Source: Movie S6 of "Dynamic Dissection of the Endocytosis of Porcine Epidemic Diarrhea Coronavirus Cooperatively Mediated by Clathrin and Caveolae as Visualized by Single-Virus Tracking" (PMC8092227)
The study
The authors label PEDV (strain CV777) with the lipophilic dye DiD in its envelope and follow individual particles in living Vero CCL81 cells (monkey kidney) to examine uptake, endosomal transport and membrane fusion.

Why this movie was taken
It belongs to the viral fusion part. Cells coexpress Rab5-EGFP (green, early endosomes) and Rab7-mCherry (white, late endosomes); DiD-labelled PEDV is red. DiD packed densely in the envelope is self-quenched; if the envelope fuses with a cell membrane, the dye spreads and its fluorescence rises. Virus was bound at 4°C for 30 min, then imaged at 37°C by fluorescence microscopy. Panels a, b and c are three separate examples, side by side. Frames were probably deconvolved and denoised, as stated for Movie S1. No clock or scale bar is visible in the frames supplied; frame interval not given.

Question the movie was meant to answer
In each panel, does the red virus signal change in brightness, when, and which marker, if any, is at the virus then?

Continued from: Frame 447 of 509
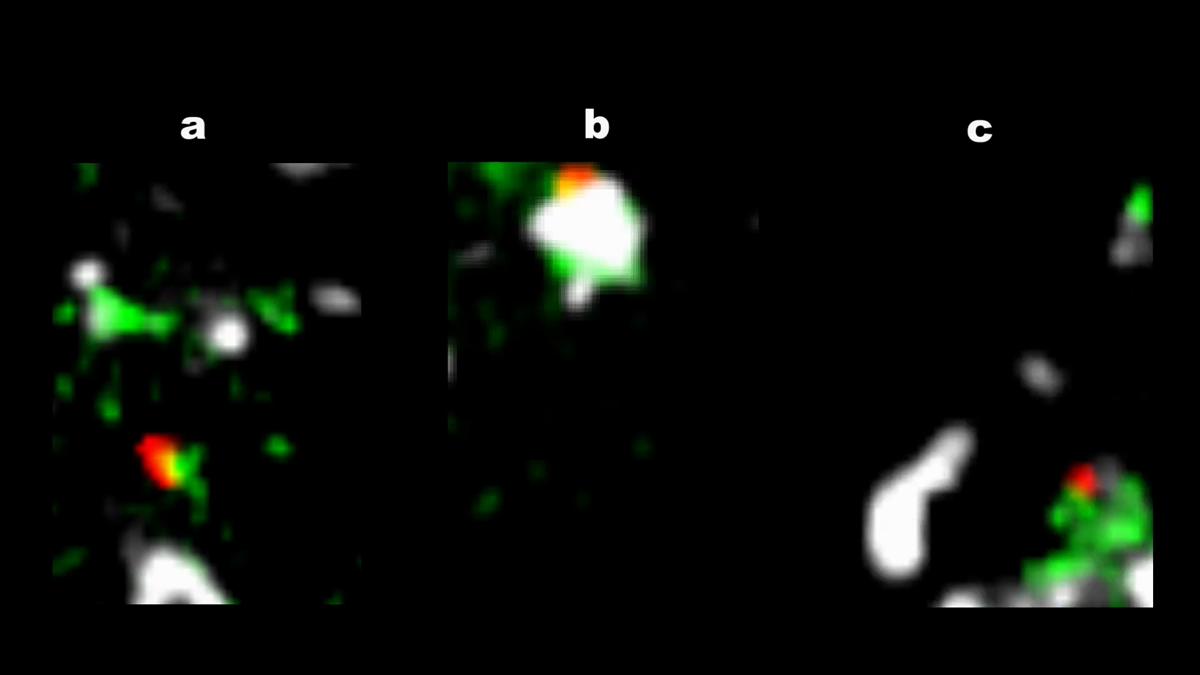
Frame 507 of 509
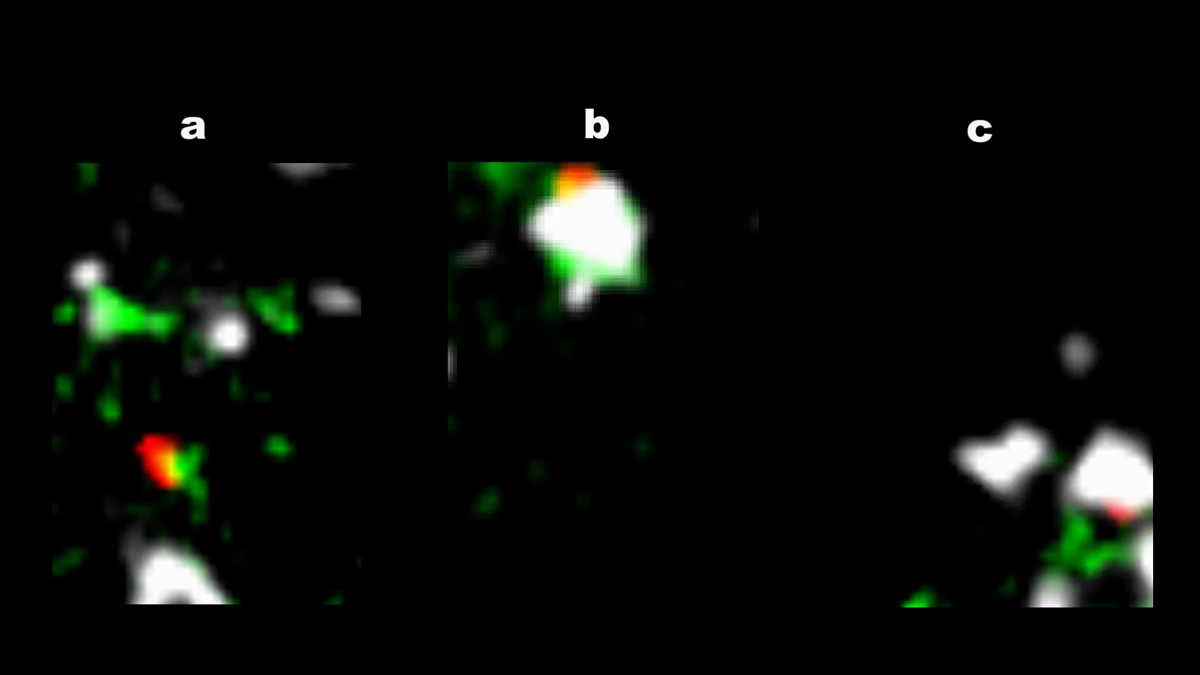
In panel c, the cell brings a large late endosome onto the virus. A faint Rab7 signal overlaps DiD early while Rab5 adjoins it, so the particle still sits at a mixed early-late site. The large Rab7 compartment then extends toward it and appears to rearrange, leaving a big body against the virus and smaller ones behind. DiD is briefly wedged between that body and Rab5, reaches the edge of the view, and disappears for two images as Rab7 covers its position, then reappears as a sliver on the Rab5-facing edge. This could be handover into the late endosome, but the edge position also fits docking or overlap in depth, as in earlier contacts that reversed.

DiD spreads slightly midway without a gain in signal, then becomes compact before Rab7 covers it. The later loss is probably masking or a step out of view, so panel c ends without a sustained rise. Panels a and b remain held images. Their DiD enlargements, each at a Rab5 endosome touched by Rab7 at or near the onset, are the movie's best but unproven fusion candidates.

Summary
PEDV entry needs the spike protein to merge the viral envelope with a host membrane, and the endosome holding the particle influences where the trigger conditions are met. No frame interval is given, so times are frame numbers; each image is held for five frames, which sets their precision. In b, the virus is already with Rab5 at frame 1, reaches the large endosomes by 31 and appears to join a larger Rab5 endosome by 57. It stays with Rab5 through repeated Rab7 contacts, and its DiD enlarges abruptly at 166. In c, the virus travels Rab-free to a Rab5 endosome by 57 and stays associated with it for much of the movie. From about 251 it occupies mixed early–late contact sites, repeatedly slipping under Rab7 signal and out again, and a large Rab7 compartment nearly covers it by 507. In a, the virus makes brief contacts with both Rabs, gains a stable Rab5 partner between 187 and 201, and its DiD enlarges abruptly at 286. The last images of b and a are at 206 and 331 and are then held.

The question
Partly answered. In a, displayed DiD signal more than doubles in one step, between 281 and 286, and stays about 2.4 times its earlier level until the last image at 331. Rab5 is at the virus throughout; Rab7 touches it only at 281–286, but that is exactly the onset. In b, DiD rises between 161 and 166 to about 1.8 times its unmasked level and holds through 181, at a Rab5 endosome touching Rab7. Rab7 then masks it (186–206), so persistence is unclear. In c, DiD fluctuates about twofold, with a three-image rise at 431–441 beside Rab5 and faint Rab7 that does not last; Rab7 hides it at the end (507). The evidence favours fusion at a Rab5-positive endosome in a, and less firmly in b, with late-endosome contact at or near both onsets. It does not prove it, because the DiD display saturates and depth, overlap and the held images limit the reading. Other work gives the late endosome weight: mouse hepatitis coronavirus fuses mostly in Rab7 or LAMP1 compartments (PMC4223067), and Rab7 knockdown lowers PEDV entry in Vero cells (PMC7011528).

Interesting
1. In b, the late endosome repeatedly presses on the virus-carrying early endosome and withdraws without taking the virus (71–121). Early–late contact may be reversible docking. I am fairly sure about the withdrawals, less about membrane contact. Fast volumetric imaging with a luminal cargo would test for content transfer.

2. The enlarged DiD in a only partly overlaps its Rab5 signal, from about a quarter to three quarters of its area (286–331), and lies to one side of it in the last image. It does not spread around an endosome outline. This could mean hemifusion, restricted lipid diffusion, a small endosome below the resolution, or an unfused particle; confidence is low. Dual labelling of envelope and viral contents, with photobleaching of DiD, would help separate these.

3. The Rab7 body in b becomes a beaded strand between two successive images, then regathers (101–121). Motors may pull elastic tubules, or linked vesicles may cluster. The shape change is clear, its cause uncertain. Super-resolution imaging, photobleaching for membrane continuity, and dynein or kinesin inhibition would test it.

